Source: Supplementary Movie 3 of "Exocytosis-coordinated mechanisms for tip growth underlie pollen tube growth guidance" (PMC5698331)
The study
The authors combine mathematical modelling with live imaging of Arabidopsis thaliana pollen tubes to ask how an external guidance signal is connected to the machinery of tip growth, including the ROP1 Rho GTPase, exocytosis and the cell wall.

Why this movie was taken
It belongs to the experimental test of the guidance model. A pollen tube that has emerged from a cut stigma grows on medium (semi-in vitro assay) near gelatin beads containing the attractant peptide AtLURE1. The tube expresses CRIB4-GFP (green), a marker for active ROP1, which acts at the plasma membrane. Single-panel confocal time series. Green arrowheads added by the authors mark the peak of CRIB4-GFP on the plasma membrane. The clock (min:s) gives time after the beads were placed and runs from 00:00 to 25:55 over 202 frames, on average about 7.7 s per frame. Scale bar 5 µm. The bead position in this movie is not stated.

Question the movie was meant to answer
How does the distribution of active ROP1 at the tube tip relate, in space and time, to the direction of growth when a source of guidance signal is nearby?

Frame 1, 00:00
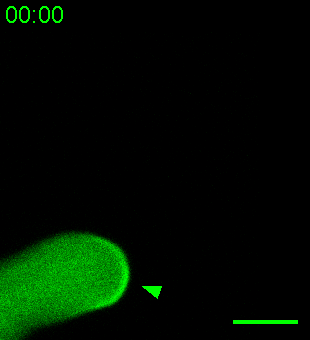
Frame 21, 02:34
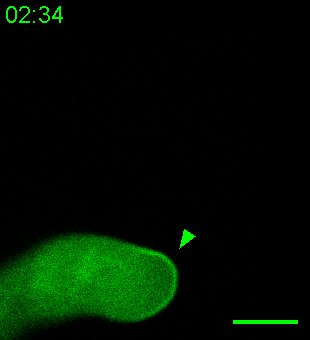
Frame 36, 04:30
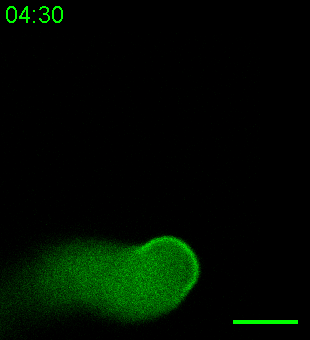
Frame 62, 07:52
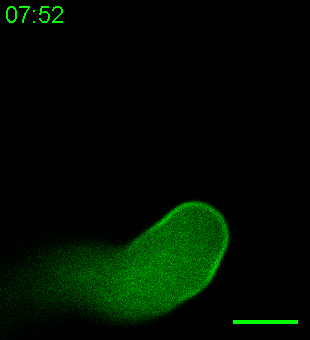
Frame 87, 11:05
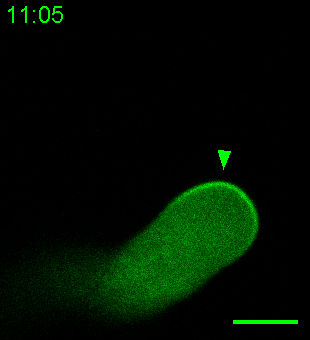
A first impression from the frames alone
Active ROP1 collapses over the dome while that dome bursts outward, then rebuilds. Seen: CRIB4-GFP caps the dome when growth is slow (frames 41, 87, 92, 110), nearly vanishes from the expanding membrane during bursts (29, 52, 98, 115, 150), and returns within roughly 30-60 s (35, 58, 104, 121, 156). The notes estimate a fall to a third or less, whereas stretching should leave about half. Known: ROP activation is opposed by GAPs and GDIs, and endocytosis can remove active ROP1 from the membrane. Inference: growth, through fast exocytosis, calcium or membrane tension, triggers loss of its own ROP1 domain. ROP1 would then act as a primer that is spent by the burst, and would not need to be sustained during growth. Delayed negative feedback of this kind is established in oscillating tubes; its repeated coupling to turning is the part worth a second look.

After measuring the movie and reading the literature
Growth switch fades while the tip surges
In one turning pollen tube, 13 of 15 fadings of the membrane marker for the growth switch ROP1 came within about 30 seconds after a peak in tip speed, behaviour that an overlapping group of authors put in print a year later.

What is missing comes first: this is one tube in one channel. Whether growth triggers the loss of active ROP1, and by which inhibitor, cannot be tested here, and without a neutral membrane marker or z-stack an optical share cannot be fully excluded.

A pollen tube grows by spurts of its tip dome, and the Rho switch ROP1 marks where. The first reader saw its marker nearly vanish whenever the dome surged. I measured speed and membrane signal along the outline of every frame.

The fading is real in this tube. Of 15 marker minima, 13 come within four frames after a speed peak, on average 14 s later; shifted peaks give about 5 and never more than 9. Of 14 speed peaks, 13 have a marker maximum shortly before and 13 a minimum after. The correlation is -0.65, weakest in the last third where the tube leaves the plane. The excess drops to 12-51% of its previous peak, to a third or less in 9 of 14 falls. Stretching alone would leave more in 14 of 14, and in 13 of 14 under a worst-case curvature.

Motion blur is too small. Edge width barely changes at the named fades, and the correlation survives correcting for it and for deep cytoplasm. Some measurements go the other way: edge width and cytoplasmic brightness both drift a little with speed, and the striking turn at frames 109-116, where the bulge centre empties while its flanks keep some marker, is not typical: flanks clearly exceed the centre in about 3 of 14 minima.

Two more results limit the reader's wording. The cap also rebuilds during steady growth, around frames 115-143. And at any moment the faster part of the dome carries more marker, so the authors' claim that the cap marks the growing site stands.

The order seen, cap, pulse, loss, is what delayed negative feedback predicts. That growth causes the loss, or that ROP1 is dispensable during the surge, is not shown.

The source paper does not describe or plot this, though Fig. 3d includes one faded-cap panel of this tube; Figs 4 and 5 do not address it, and the simulations never lose their cap in the frames viewed. The 2018 REN4 paper, with the same marker and overlapping authors, reports weak ROP1 during fast elongation and a rise followed by rapid removal at the new site in reorientation. Older papers on oscillating ROP1 were seen only by title.

This is a sound observation of known biology; what is left is a measured lag and event count in one bead-guided tube.

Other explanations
1. Stretching or dilution by unlabelled new membrane: contributes, but predicts 0.51-0.85 left (sphere) or 0.34-0.76 (worst case) against 0.12-0.51 seen; exceeded in 14 of 14 and 13 of 14 falls. Tangential stretch was not measured. 10% as sole cause. 
2. Focus: the shank's focus changes. Edge width at the six named falls changes by at most 0.2 px and the lag-2 correlation survives correction for edge width and deep cytoplasm (partial r -0.59). Against this exclusion: edge width itself covaries with speed (r +0.39 one frame after) and with cytoplasm as above, and flanks are clearly brighter than the centre in only about 3 of 14 minima (38, 99, 116), so the flank control is not general. 10% as main cause; the decisive test (z-stack, neutral marker) is missing. 
3. Motion blur: 3-4.5 px simulated blur lowers the ratio only from 1.9-2.1 to 1.74-2.02; observed values reach 1.06-1.25 in five of the six blur-comparison frames checked (frame 52 was already at 1.45). Rejected. 
4. Threshold-contour bias: a fading edge would mimic retraction, the opposite sign. Rejected by inference. 
5. Growth itself (tension, calcium, exocytosis) as proximal trigger: compatible, untested, about 25%; it is a variant of the best reading, not exclusive with it.

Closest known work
Nearest, opened: PMC6030205 (REN4, Nat Commun 2018). Same marker and species, semi-in-vitro tube, overlapping authors. It states that weak apical ROP1 coincides with fast elongation and persistent high ROP1 with slower growth, that a CRIB4-GFP rise is followed by rapid joint removal with REN4, and that in reorientation there is an asymmetric increase then decrease at the new site; ren4-1 lengthens the cap and the period. Left as new: only the event counts, lag and dilution comparison in one bead-guided tube; the passages read mention no LURE bead. Its supplementary figures and movies were not opened. 
PMC5698331 (source, opened): holds the images, not the claim. 
PMC6630365 (review, opened in part): cites the older work. 
Hwang et al. 2005 and Yan et al. 2009 on oscillating ROP1: seen only as titles in reference lists; guessed ids were not in the open collection, so their contents are not tested.

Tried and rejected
First dome definition jumped to the blurred shank and divided by near zero; replaced with an edge-quality filter. Local speed against local marker in space: expected negative, found positive at every lag (about +0.4 to +0.5). Flanks kept at every fade: not so, about 3 of 14. Motion blur, dilution alone, edge width and deep cytoplasm, repeated frames (none) do not explain the effect.

